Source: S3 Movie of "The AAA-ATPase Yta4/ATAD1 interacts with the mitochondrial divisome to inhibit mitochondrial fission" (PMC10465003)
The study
The authors use the fission yeast Schizosaccharomyces pombe to ask whether Yta4, an AAA-ATPase of the mitochondrial outer membrane (homologue of budding yeast Msp1 and human ATAD1), has a role in mitochondrial shape and dynamics.

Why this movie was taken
It belongs to a set of three comparing wild-type cells, cells lacking the yta4 gene (yta4Δ), and yta4Δ cells given back Yta4 tagged with 13Myc and expressed from its own promoter. This one is the third strain. The grey signal is Sdh2-mCherry, which the paper uses as a mitochondrial matrix marker; the Myc tag is not fluorescent. Single panel, live spinning-disk confocal imaging at 100×; the related figure shows maximum projections of 11-plane stacks. One frame every 0.5 min, 21 frames, so about 10 min; the clock is printed at the top, and its first digit seems to be cut off in the last frame. No drug treatment is mentioned. No scale bar is visible in the frames.

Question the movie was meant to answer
What shape do the mitochondria have in this strain, and how do they change over time, including any dividing or joining?

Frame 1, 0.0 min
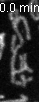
The fission yeast cell carries its mitochondria as long tubules, whose shape depends on a balance between division and fusion. In this species, as known from other work, the dynamin-related GTPase Dnm1 assembles on the outer membrane and cuts tubules, Fzo1 and Msp1 (here the OPA1-type fusion protein, not the budding yeast ATPase of that name) join them, and association with microtubules helps stretch them along the cell. Yta4 sits on the outer membrane, where its relatives pull mistargeted tail-anchored proteins out of the bilayer, so it could plausibly act on proteins that set this balance. Here Yta4-13Myc has been returned to cells lacking the gene, testing whether it restores wild-type mitochondrial form and behaviour.

At the start, the cell has an extended, branched mitochondrial network rather than scattered fragments: Sdh2-mCherry marks long tubules running mostly along the cell axis, with arches, free tips and apparent three-way junctions. Near one end, a cross-bridge seems to link a long lateral tubule to a branched group, and its slightly uneven signal makes it worth watching for division. If this is a projection, overlapping tubules could mimic junctions, and one time point cannot reveal how often the network divides or fuses.

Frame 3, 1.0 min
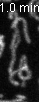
The mitochondrial network is remodelling at both its ends and its branches within a minute, with one probable division and one probable joining. At 0.0 min the lateral tubule curved round to meet the small branched piece near the cell end. By 0.5 min a dark gap separates them, and it persists at 1.0 min, as expected if Dnm1 had cut the tubule there, although Dnm1 is not labelled and a weak contact could simply have come apart. That branched piece then moved against the neighbouring group, and its arms closed into a ring by 1.0 min. Fzo1-dependent fusion could do this, but touching or overlapping tubules would look the same until they move together or exchange matrix.

The cross-bridge has thinned but still holds, so it has not divided. Farther along the cell, the kinked tubule has swung in beside the lateral tubule's free arm, a change of position rather than clear fusion. Division and joining thus both seem active in this strain, without general fragmentation.

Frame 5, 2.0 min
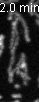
The lateral tubule probably divides again, shedding a small mitochondrion from its tip. At 1.0 min its hooked end swelled into a brighter knob; by 1.5 min the tubule ends bluntly and a separate round body lies beyond it, still apart at 2.0 min. A persistent gap fits scission at the neck of the knob, probably by Dnm1, with the cut end then recoiling or being pulled back, although a thin connector too dim to detect is possible.

The neighbouring ring stretches and opens on the side facing the cross-bridge by 1.5 min, so the joining suggested earlier is less secure: it was either short-lived or only contact. The cross-bridge has not thinned progressively toward a break; it remains continuous. Farther along, the lateral tubule's free arm probably joins the far group. Until 0.5 min a dark gap separated its tip from a short branch of that group; by 1.5 min arm and branch run on as one line, and still do at 2.0 min. With the kinked tubule already joined to the same arm, this would turn two parallel strands into a closed loop. End-to-end fusion by Fzo1 and Msp1 would explain it, though the kinked tubule lies so close that overlap could mimic the join. Loss at one tip and joining at the other leave the network mostly long and tubular.

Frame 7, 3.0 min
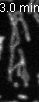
The network mainly reshapes its branches and junctions over this minute, with no clear new division. The shed mitochondrion stays separate and the lateral tubule's cut end does not reach it, which strengthens the case for scission. The cross-bridge survives again: its junction slides along the branched group to the brightest node, leaving a short arm hanging free, so the earlier ring remains open.

That group also swings its free tip toward the paired lateral strands, seems to touch them at 2.5 min and is apart again by 3.0 min. A meeting that brief looks like contact without lasting fusion. The inner strand behaves differently: it bows outward while both its ends stay attached to its partner, opening a closed loop. Staying attached while bending favours real junctions over overlap, including the new join between the lateral arm and the far group. At the opposite end of the cell, a bright tubule tip that had ended free beside the lateral tubule comes to lie against it and looks continuous by 2.5 min. The rest of that tubule is lost under the clock, and nothing separates fusion from a tip resting on its neighbour.

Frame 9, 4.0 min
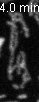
The branched group makes the largest change, and it comes in the last half-minute. Its free arm looked like a single tubule at 3.0 and 3.5 min; by 4.0 min two limbs lie side by side, close at their tips, and the second runs back to the cross-bridge in line with the short arm hanging beyond it. The group had shown two such limbs at the start, so two strands that had overlapped have probably moved apart. A tubule folding back and fusing with its own base would look similar but is not needed to explain it. The dimmer cross-bridge now meets this inner limb, and no break is clear.

The group's end also bends toward the shed mitochondrion, which lengthens or turns to lie almost end to end with it. They nearly touch, so a fragment made by division may be about to rejoin the network, but fusion is not yet shown.

Farther along, a short side branch stands out from the lateral tubule from 3.5 min on, close to where the bright tip had settled; it may be that tip swung outward, or a branch newly drawn out. The inner strand straightens while its loop survives, again favouring real attachment.

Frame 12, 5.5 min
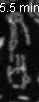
The lateral tubule divides again, and this time the cut splits the main network in two. The tubule is still continuous at 4.5 min, but by 5.0 min a gap opens just beyond its junction with the cross-bridge, and the gap remains at 5.5 min. The two blunt ends stay roughly in line, which fits local scission, probably by Dnm1, better than a tubule being dragged apart. The cross-bridge holds, so the severed segment now belongs to the branched group.

That group's two limbs have separate free tips from 4.5 min, as expected of two strands that had lain over one another rather than a closed loop. On its outer side, a small ring of tubule opens by 5.0 min. The shed mitochondrion rounds up and moves clear at 4.5 min, then returns and touches the group's end by 5.5 min; fusion is possible but unproven.

At the far end, the free arm lengthens or slides steadily toward mid-cell, probably along microtubules, while the short side branch folds or retracts into the network by 5.5 min.

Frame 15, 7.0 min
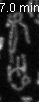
The shed mitochondrion probably rejoins the network, the most convincing fusion so far. It had come apart from the group's end again at 6.0 min, so the touch at 5.5 min was only contact. By 6.5 min the group's end curves out to meet it, and by 7.0 min they form one smooth arc with a more even Sdh2-mCherry signal. That fits fusion by Fzo1 and then Msp1, although tight end-to-end contact is not excluded. The fragment would thus have been released and recaptured within minutes.

The gap in the lateral tubule persists although its ends stay close, supporting scission. The fork's inner limb now projects farther past the cross-bridge as its free tip draws back, so it may be sliding across it rather than branching from it.

Toward the far end, the paired strands pinch together at 6.0 min, then separate into a long loop. The free arm's base looks broken at 6.5 min but linked by a thin strand at 7.0 min, so I would not call it division.

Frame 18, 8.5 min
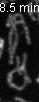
The severed segment probably fuses with the very fragment it had shed from its tip, closing a large ring at this end of the cell. At 7.0 min a gap still separated its blunt end from the arc containing the recaptured mitochondrion; by 7.5 min they are continuous, and they stay so while the ring rounds up by 8.5 min. Holding together through that change of shape favours Fzo1- and Msp1-dependent fusion over contact.

The segment's other cut end shortens, gathers into a bright knob at the cross-bridge junction at 8.0 min, and is gone by 8.5 min. The stub was probably drawn into the ring, turning a three-way junction into a simple bend. The gap to the lateral tubule widens, strengthening the case for scission.

The branched group's small side loop collapses or turns edge-on. The inner limb still crosses the cross-bridge, and the far free arm is clearly attached at 7.5 min, so its earlier apparent break was not division.

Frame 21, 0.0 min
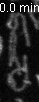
The network may be reconnecting across the earlier cut by another route. By 10.0 min (the clock's leading digit is cut off), the fork's inner limb, whose tip was still free at 9.5 min, meets the paired lateral strands. The lateral tubule's own cut end stays apart from the ring. Fusion here could restore matrix continuity, but one final frame cannot separate it from contact. The limb's other end looks like a small piece just inside the ring from 9.5 min, either pinched off or joined too dimly to see.

The ring stays closed as it deforms, strengthening the case for fusion. At the far end, the strand bridging to the free arm lets go and folds back by 9.5 min, while the bright-tipped short branch bends onto the lateral strands and closes a loop that persists.

Over 10 min, this strain thus keeps long, connected tubules, with probable divisions offset by probable fusions. Whether that matches wild type needs the companion movies.

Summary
The fission yeast cell carries its mitochondria as a few long, branched tubules. From other work, Dnm1 cuts such tubules, Fzo1 and Msp1 fuse them, and attachment to dynamic microtubules spreads them along the cell [PMC4457142] and inhibits their fission [PMC10112971]. Here Sdh2-mCherry shows the network changing its connections without fragmenting. The lateral tubule probably divided three times: from a branched piece at 0.5 min, at its tip by 1.5 min, releasing a small mitochondrion, and beside the cross-bridge by 5.0 min. That last gap persisted and then widened. Probable fusions worked the other way: the lateral tubule's free arm joined the far group by 1.5 min, making a long loop still seen at 8.5 min; the released mitochondrion joined the branched group by 7.0 min; and the severed segment joined that same mitochondrion by 7.5 min. This closed a ring that lasted to the end. At 10.0 min (clock digit lost), the inner limb met the lateral strands, perhaps reconnecting the network. Several other contacts separated again, so touching alone did not establish fusion.

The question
In this strain the mitochondria are long, branched tubules aligned mostly with the cell axis, with junctions, free tips and loops; the 0.0, 4.0 and 10.0 min frames show this form persisting. They divide and join within minutes. The best-supported divisions are at 1.5 and 5.0 min, with gaps still present at 2.0 and 7.0 min; the best-supported joinings are at 7.0 and 7.5 min, with the ring intact at 10.0 min. The movie answers shape clearly but dynamics only partly: it follows one cell, one end of it lies under the clock, and in probable projections overlap or thin connectors could mislead. Beside its companion movies, this cell resembles the wild-type cell, which also keeps long axial tubules with a few small pieces, and differs from the yta4Δ cell, whose network lies in at least five short pieces by 10 min. That fits rescue by Yta4-13Myc, but one cell per strain cannot prove it.

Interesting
First, the fragment shed at 1.5 min was probably recaptured by the branched group at 7.0 min, after touching it and separating, and was rejoined by its parent segment half a minute later. Division followed by fusion to a different partner would redistribute matrix contents and membrane proteins. I am moderately sure; photoactivating a matrix fluorophore in the fragment would show whether its contents spread, and Dnm1-GFP would show whether Dnm1 marks the cut.

Second, the ring closed at 7.5 min and stayed closed while it deformed. It may simply be a by-product of fusion, or it may be wrapped around another organelle. Closure is fairly likely, its meaning uncertain; z-resolved imaging with nuclear and vacuolar markers, plus bleaching one sector, would test both.

Third, the far free arm drew back by 4.0 min, reached out again by 5.5 min, and lay slightly farther toward mid-cell at 10.0 min. It could be following microtubule growth and shrinkage. The movement is clear, the cause a guess; imaging GFP-tubulin and depolymerising microtubules with carbendazim would test it.

